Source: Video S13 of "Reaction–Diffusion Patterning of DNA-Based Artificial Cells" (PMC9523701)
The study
The authors build membraneless artificial cells, spherical condensates about 10–40 µm across that self-assemble from cholesterol-tagged DNA nanostructures, and use reaction–diffusion of DNA strands to place different functional strands in concentric regions. No living cells are filmed.

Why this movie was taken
It is one of two example fields testing artificial cells patterned with an inner "nucleus" carrying a DNA template with a T7 promoter and an outer "shell" carrying a DNA capture strand. T7 RNA polymerase, NTPs and the dye DFHBI are supplied in the surrounding solution. Cyan is a fluorophore on the bridging strand that anchors the template, so it marks the nucleus; orange reports the Broccoli RNA aptamer, which fluoresces when bound to DFHBI. Single-panel confocal view of several artificial cells; 32 frames, about 30 min apart, printed clock from 30 min 31 s to 16 h 00 min 33 s. Scale bar 20 µm.

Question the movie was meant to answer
Is the RNA aptamer made in these artificial cells, and if so, when and where does its signal appear over time?

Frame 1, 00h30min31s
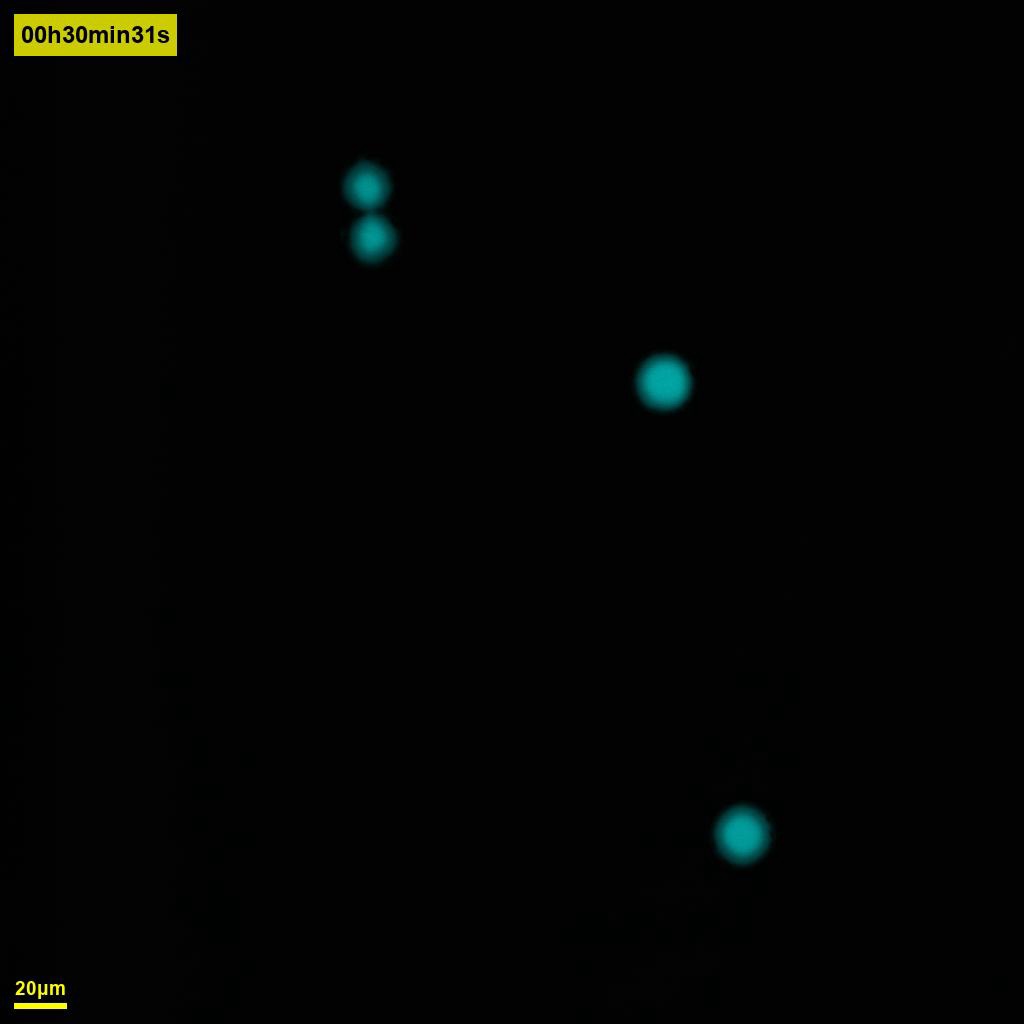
Each artificial cell is a membraneless DNA condensate, a porous network of nanostructures held together by their cholesterol tags. Reaction–diffusion has assigned its strands to zones: a bridging strand anchors the T7 template in the nucleus, and a capture strand occupies the shell. With no membrane in the way, T7 RNA polymerase, NTPs and DFHBI should be able to diffuse in from the solution. Polymerase that reaches the promoter would transcribe Broccoli RNA, which becomes fluorescent once it folds and binds DFHBI. The transcript is not tied to its template, so it can diffuse outward and be caught in the shell or lost to the medium. The experiment asks whether this happens, and where the RNA accumulates.

At 30 min, the templates are in place but no aptamer is detectable: four cells, two of them touching, carry the bridging-strand marker, and neither they nor the medium shows Broccoli signal. The nuclei are about 18 µm wide at half brightness in the isolated cells and about 14 µm in the touching pair. Each of the pair carries only a little over half as much marker, so probably fewer templates. The marker fades outward into a faint skirt, so the nuclear boundary looks graded, though out-of-focus blur may contribute. The shell has no label of its own and cannot be seen yet. Transcription may already have begun, with too little folded, dye-bound RNA to detect.

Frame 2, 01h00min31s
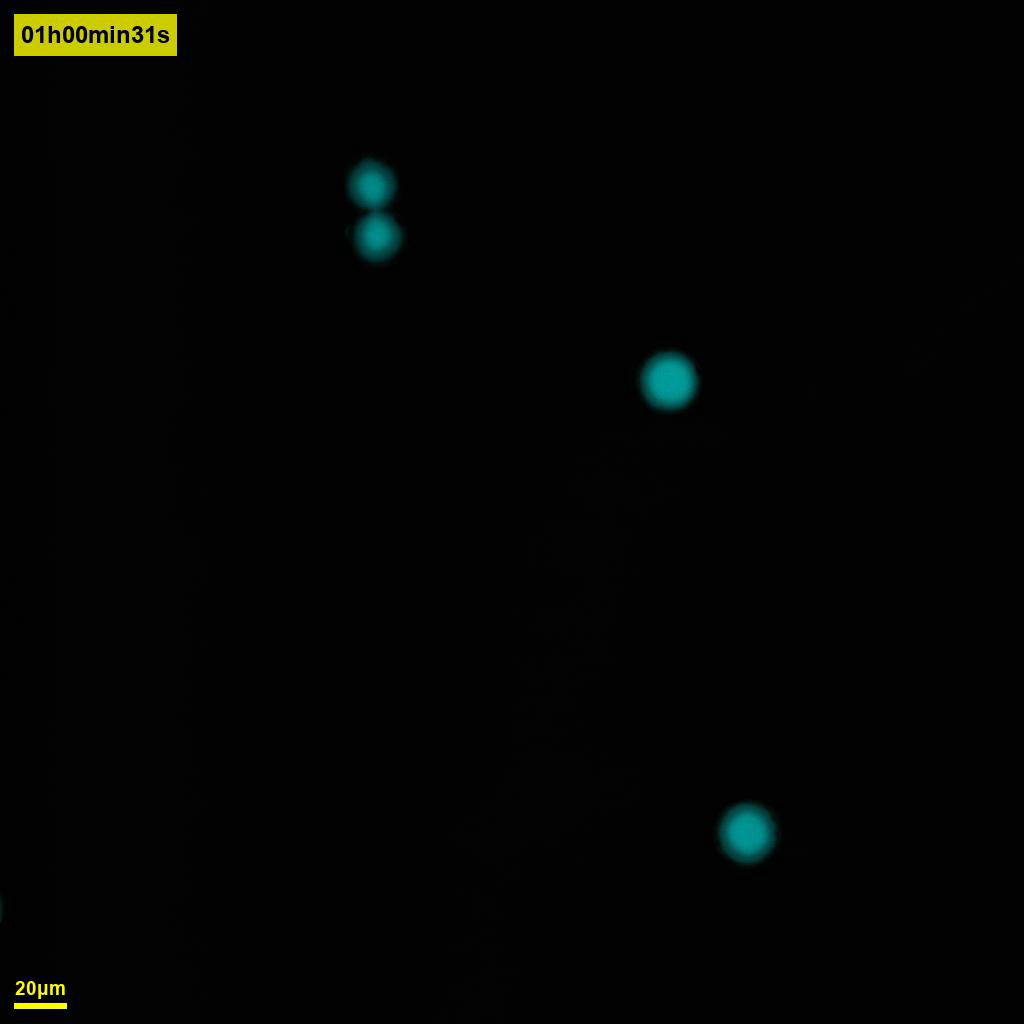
By one hour, the artificial cells still hold their templates in place, but none shows detectable Broccoli RNA. The bridging-strand marker keeps its centre-bright profile in all four cells, and the medium stays dark, so the nuclear strands have not visibly spread or leaked over this half hour. This suggests the reaction–diffusion pattern is stable on this timescale, probably because base-pairing holds the bridging strands to the condensate's nanostructures. The two touching cells also remain separate, with no sign of fusion.

The missing aptamer signal does not show that the polymerase is idle. In bulk reactions T7 RNA polymerase makes RNA within minutes, so the lag here more likely reflects accumulation: slow entry of polymerase into the dense DNA network, few active templates, or early transcripts diluted into the much larger surrounding volume before enough are captured. The frames cannot yet separate these possibilities.

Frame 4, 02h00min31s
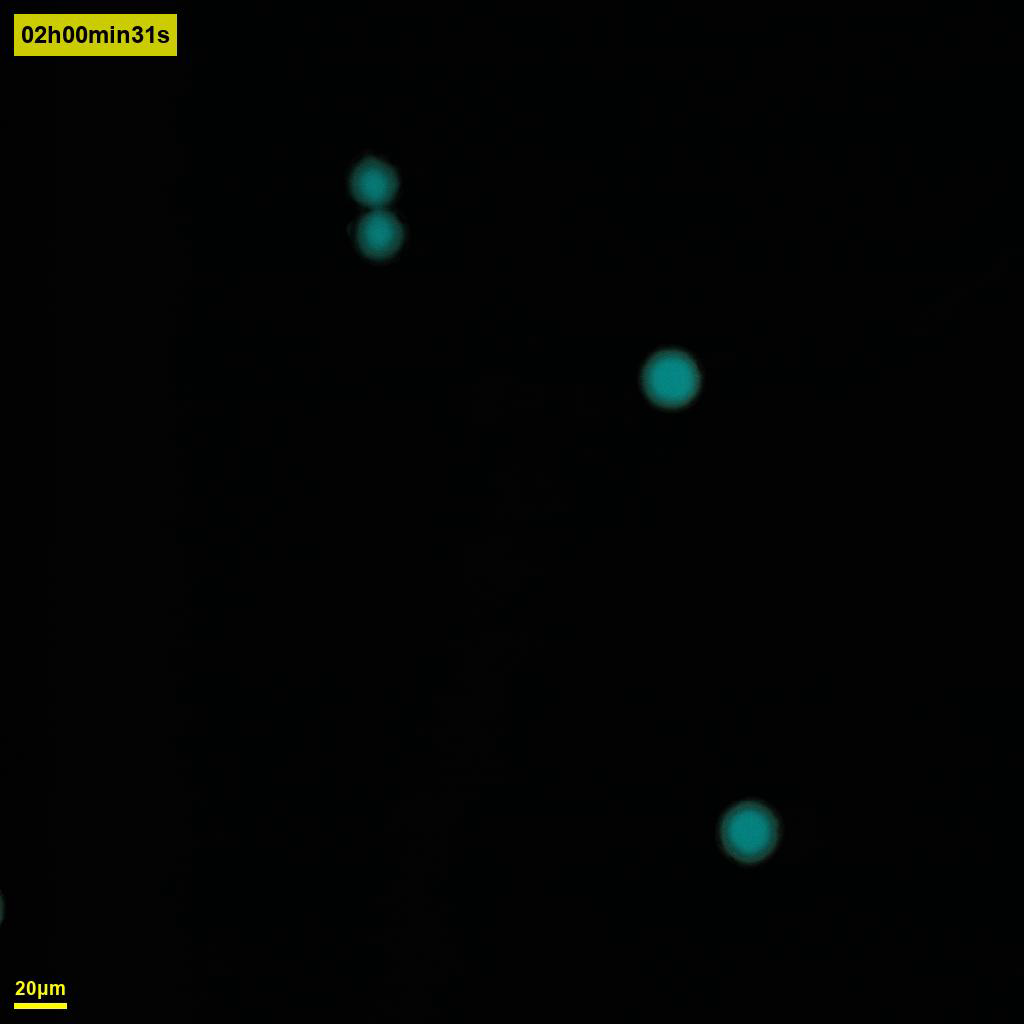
The artificial cells have begun to accumulate fluorescent Broccoli RNA, so polymerase, NTPs and dye are evidently working together. A faint aptamer signal now rings the nucleus in all four cells and gives the first outline of the shell. The ring was already just detectable at 1.5 h at about half this strength, so RNA is building gradually. The medium remains dark.

The RNA appears first in the innermost shell, immediately outside the nuclear marker, and is much weaker in the outer shell. This is the order expected if transcripts diffuse out of the nucleus and base-pair with the first free capture strands they meet. RNA arriving from the medium should instead load the outer margin first. Polymerase entering from outside could also reach the outermost templates first, and would start RNA production at this same boundary. Dye simply sticking to DNA is less likely, since that should not need more than an hour to appear.

The bridging-strand marker has dimmed by about a fifth since the start. Its half-brightness width has grown by roughly 1–1.5 µm, which could be slight strand spreading or a settling focus. Photobleaching or slow strand loss could explain the dimming, and the frames cannot tell which.

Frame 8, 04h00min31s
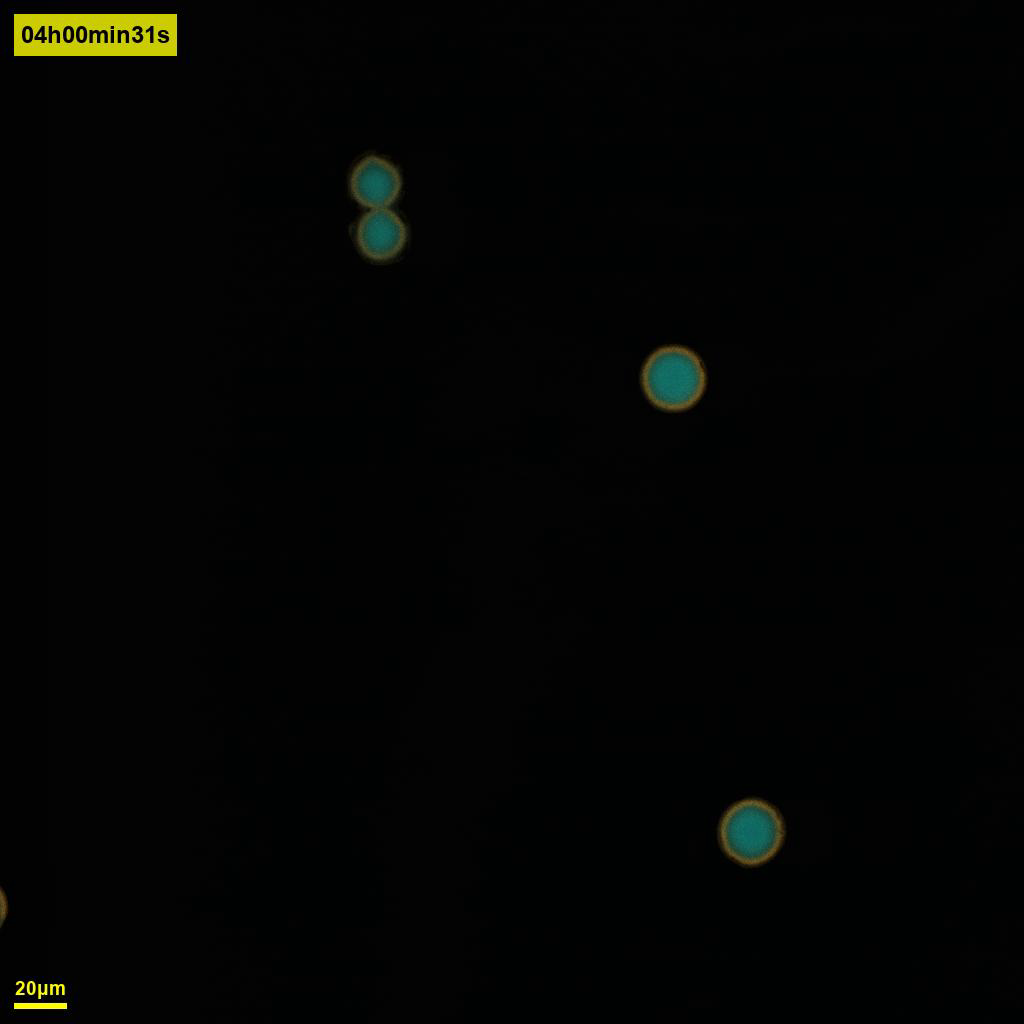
The artificial cells keep making Broccoli RNA and are storing it in the shell from the inside outward. The aptamer signal rises at every time point from 2 to 4 h, so transcription is outpacing any loss of captured RNA, and each nucleus is now surrounded by a distinct bright ring about 3 µm wide. The ring's brightest zone has moved outward by just under 1 µm in the isolated cells, leaving a fainter fringe outside it that is not yet filled. The touching pair shows the same arrangement, with thin outer margins already faintly outlined.

An outward-moving load is what capture near the source predicts: the inner capture strands fill first, and later transcripts must travel past them to find free ones. RNA re-entering from the medium would have filled the outer edge first, so it is at most a minor supply here. The medium stays dark, probably because free transcripts are too dilute to see.

The two isolated cells have brighter rings than the touching pair, in line with the larger amount of bridging-strand marker, and probably template, in their nuclei. The marker keeps dimming but stays central, so templates are not visibly moving into the shell. The isolated cells' fluorescent outlines widen by a little over 1 µm, mostly because RNA is reaching further out.

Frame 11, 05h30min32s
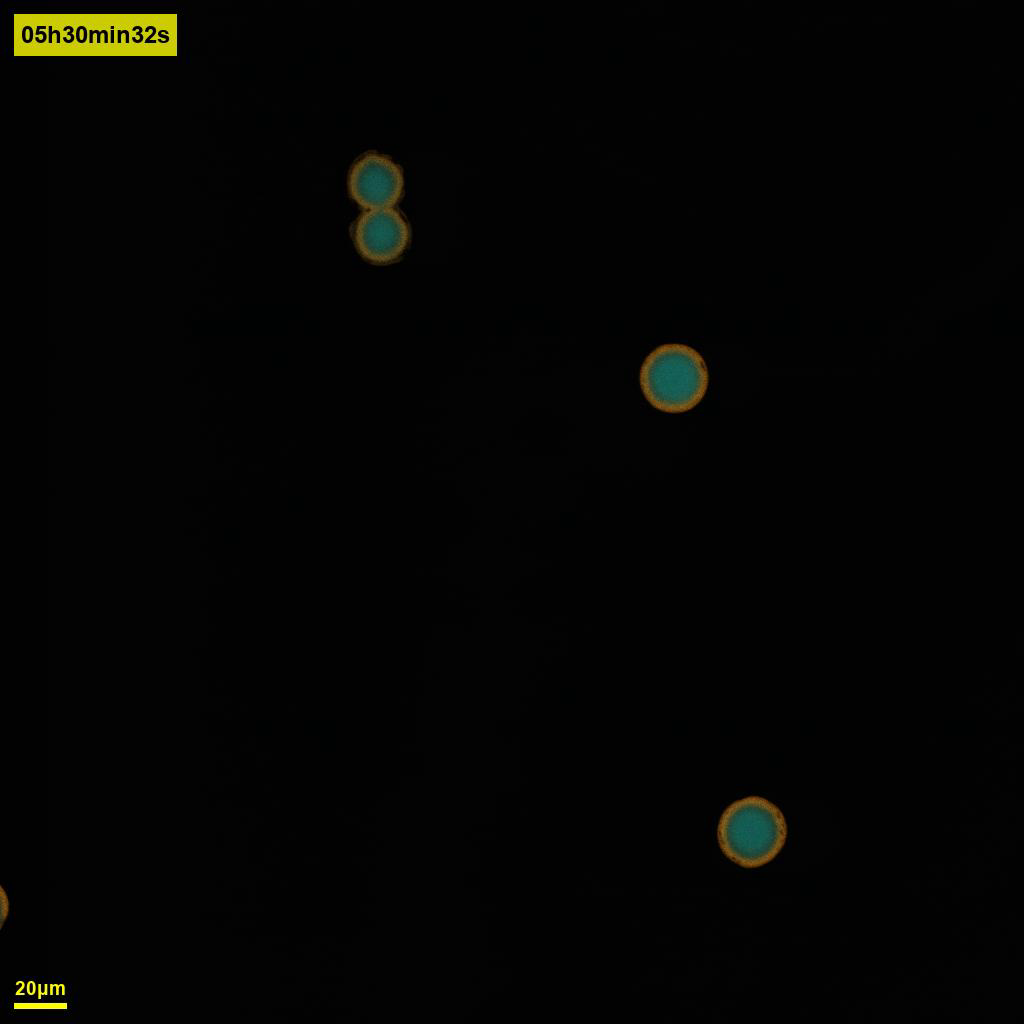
The wave of captured Broccoli RNA has crossed the isolated cells' shells and reached their outer edge. Between 4 and 5.5 h their inner shell brightens only a little while the outermost zone roughly doubles, so the inner capture strands are probably close to full and new transcripts bind further out. Total signal still rises in every cell but is already slowing in the isolated ones. The touching pair trails them: its inner shells are bright while its outer margins are still filling. Aptamer now also occupies the contact between its nuclei, so the two keep separate nuclei within adjoining shells.

The shell band has widened to about 3.5 µm. The isolated cells' fluorescent outlines gain about 1.5 µm in diameter, but this need not mean swelling. The nuclear marker keeps its width, and the pair's outer margin was outlined faintly before it filled. In a second field of the same study, a cell imaged in bright field keeps a constant outline while its shell fills. RNA reaching pre-existing outer shell is therefore the better explanation. The marker continues to dim in place, which could be bleaching or strand loss.

Small dark pockets stand out in the isolated cells' shells, and the pair's outer edges look ragged. These are probably gaps or inclusions in the DNA network made visible as RNA fills around them. The bright-field cell shows similar inclusions in its shell at 30 min, before any RNA signal.

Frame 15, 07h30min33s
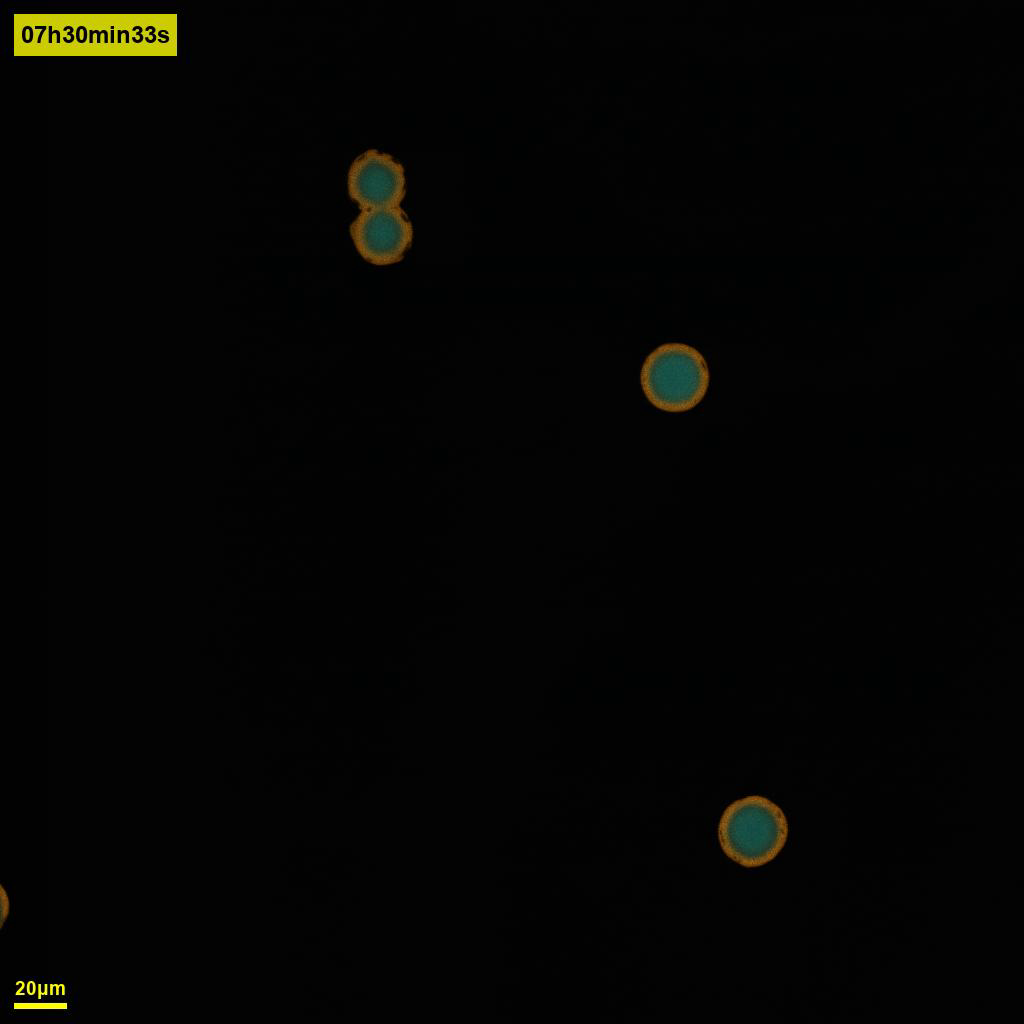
The touching pair is catching up: its shells gain nearly a third more Broccoli signal between 5.5 and 7.5 h, while the isolated cells gain less than a tenth. All share one medium, so the pair's gain argues that polymerase, NTPs and dye have not run out. The isolated cells are more likely limited locally, because their capture strands are nearly full right to the outer edge. The pair's slower filling fits its smaller nuclei and lower marker content relative to the shell they must fill, though it may also capture RNA released by its neighbours.

In the pair, the RNA front now completes the outward passage already made in the isolated cells. Its outer margins, faint at 5.5 h, become as bright as the inner shell over much of their length, and the notches and small gaps near the contact sharpen because RNA now surrounds them. The shells adjoin, but the nuclei stay separate. The isolated cells' outlines stay at about 26 µm, as expected once the front has reached the boundary.

The bridging-strand marker dims further in every cell without spreading outward, and aptamer signal remains concentrated in the shells.

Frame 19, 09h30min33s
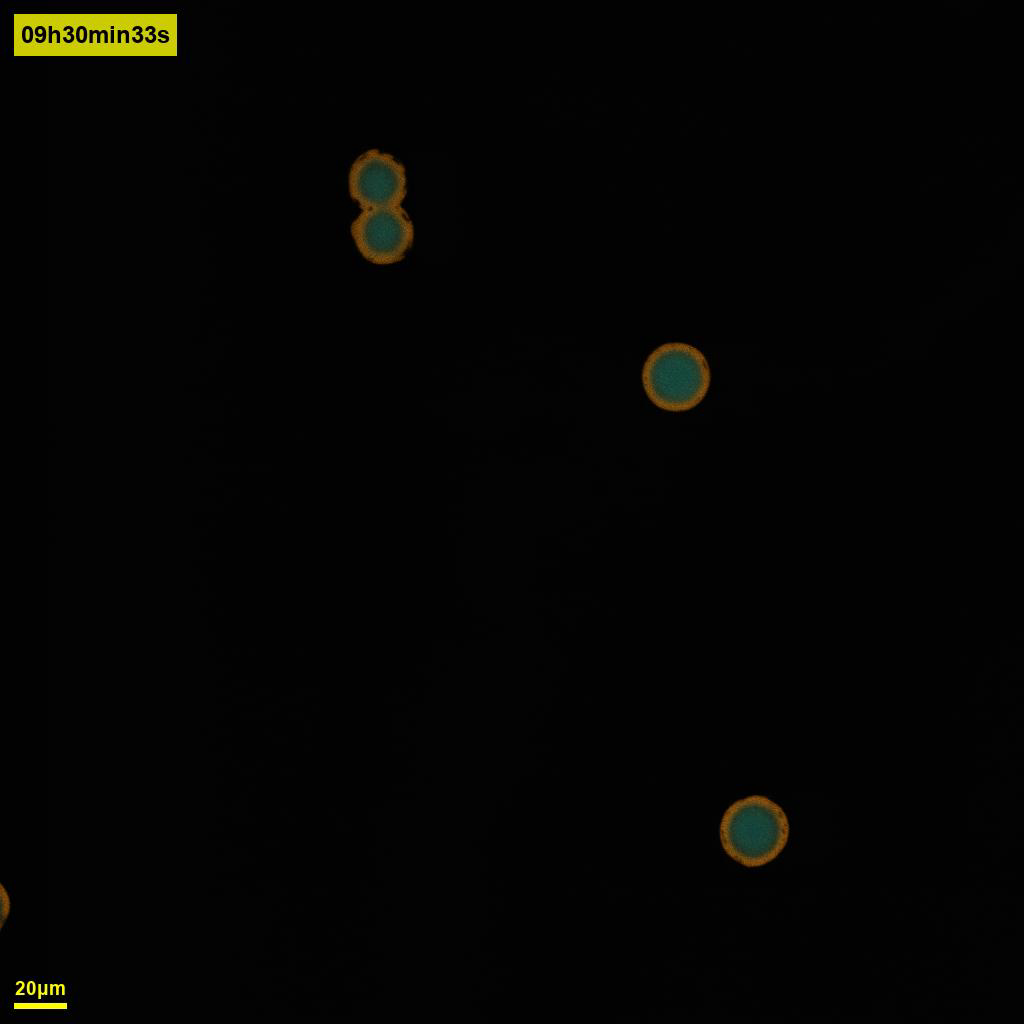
The shells of all four artificial cells have stopped gaining Broccoli RNA. The touching pair and the isolated cells both reach their highest signal at about 7.5–8 h, and by 9.5 h all have dimmed by a few per cent. The pair settles roughly a tenth below the isolated cells. Capture strands filled to a similar density would explain this nearly shared ceiling despite different filling rates. But because every cell has now stalled at about the same time, falling NTPs or ageing polymerase in the common medium are also possible; the pair's earlier catch-up argued against these only until 7.5 h. Dye bleaching could also offset slow continued capture. If transcription continues, the surplus RNA must be escaping too dilute to see, since the medium stays dark.

The RNA stays in the shell without spreading into the nucleus, consistent with retention by base-pairing. The isolated cells' outlines remain about 26 µm across, and the pair keeps its gaps and separate nuclei, so the networks are not visibly relaxing or fusing. The bridging-strand marker dims further in place, which fits bleaching, though slow strand loss remains possible.

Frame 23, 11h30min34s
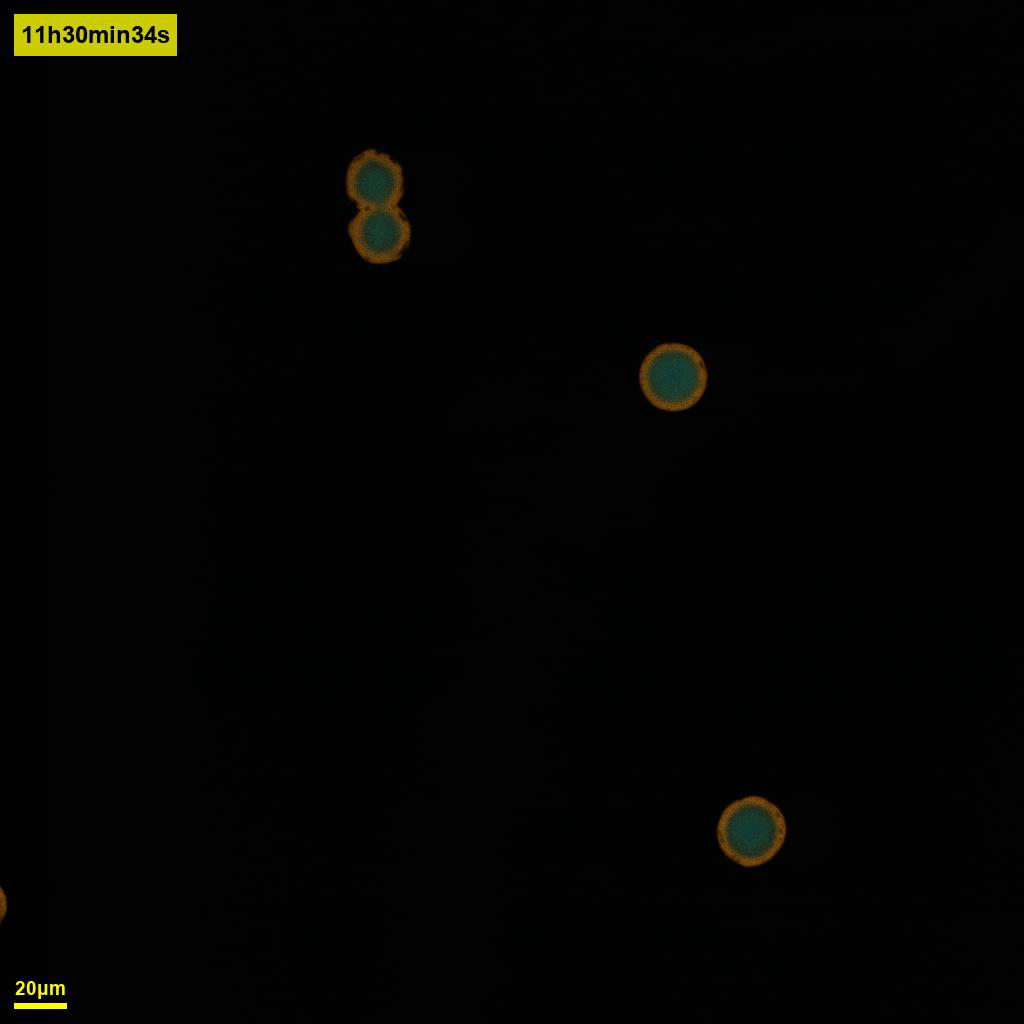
The artificial cells are holding most of their Broccoli RNA rather than adding to it. From 9.5 h the shells dim by a further 8% or so and then level off by about 11 h, in the touching pair and the isolated cells alike. A second field from the same study dims at about the same clock time, so the cause is probably shared, such as dye, solution conditions or imaging, and not something local to one cell. The loss is slightly greater toward the outer edge of the isolated cells' shells, so some RNA escaping to the medium is also possible. Captured RNA is evidently not lost quickly, which fits stable base-pairing to capture strands and little RNA degradation. A balance between slow loss and continued transcription would look the same, so the frames cannot show whether the polymerase is still working. In other work, DFHBI binds Spinach-type aptamers with dissociation constants of about 0.3 µM or weaker (PMC8016939), so exchange with fresh dye from solution probably limits bleaching of the shell signal.

The bridging-strand marker dims a little more but stays nuclear, without spreading into the shells. Outlines, shell gaps and the pair's separate nuclei persist, so the DNA networks behave like arrested gels rather than fluid droplets over these hours. Earlier notes counted four cells; a fifth, cut off by the field edge, also carries aptamer in its shell.

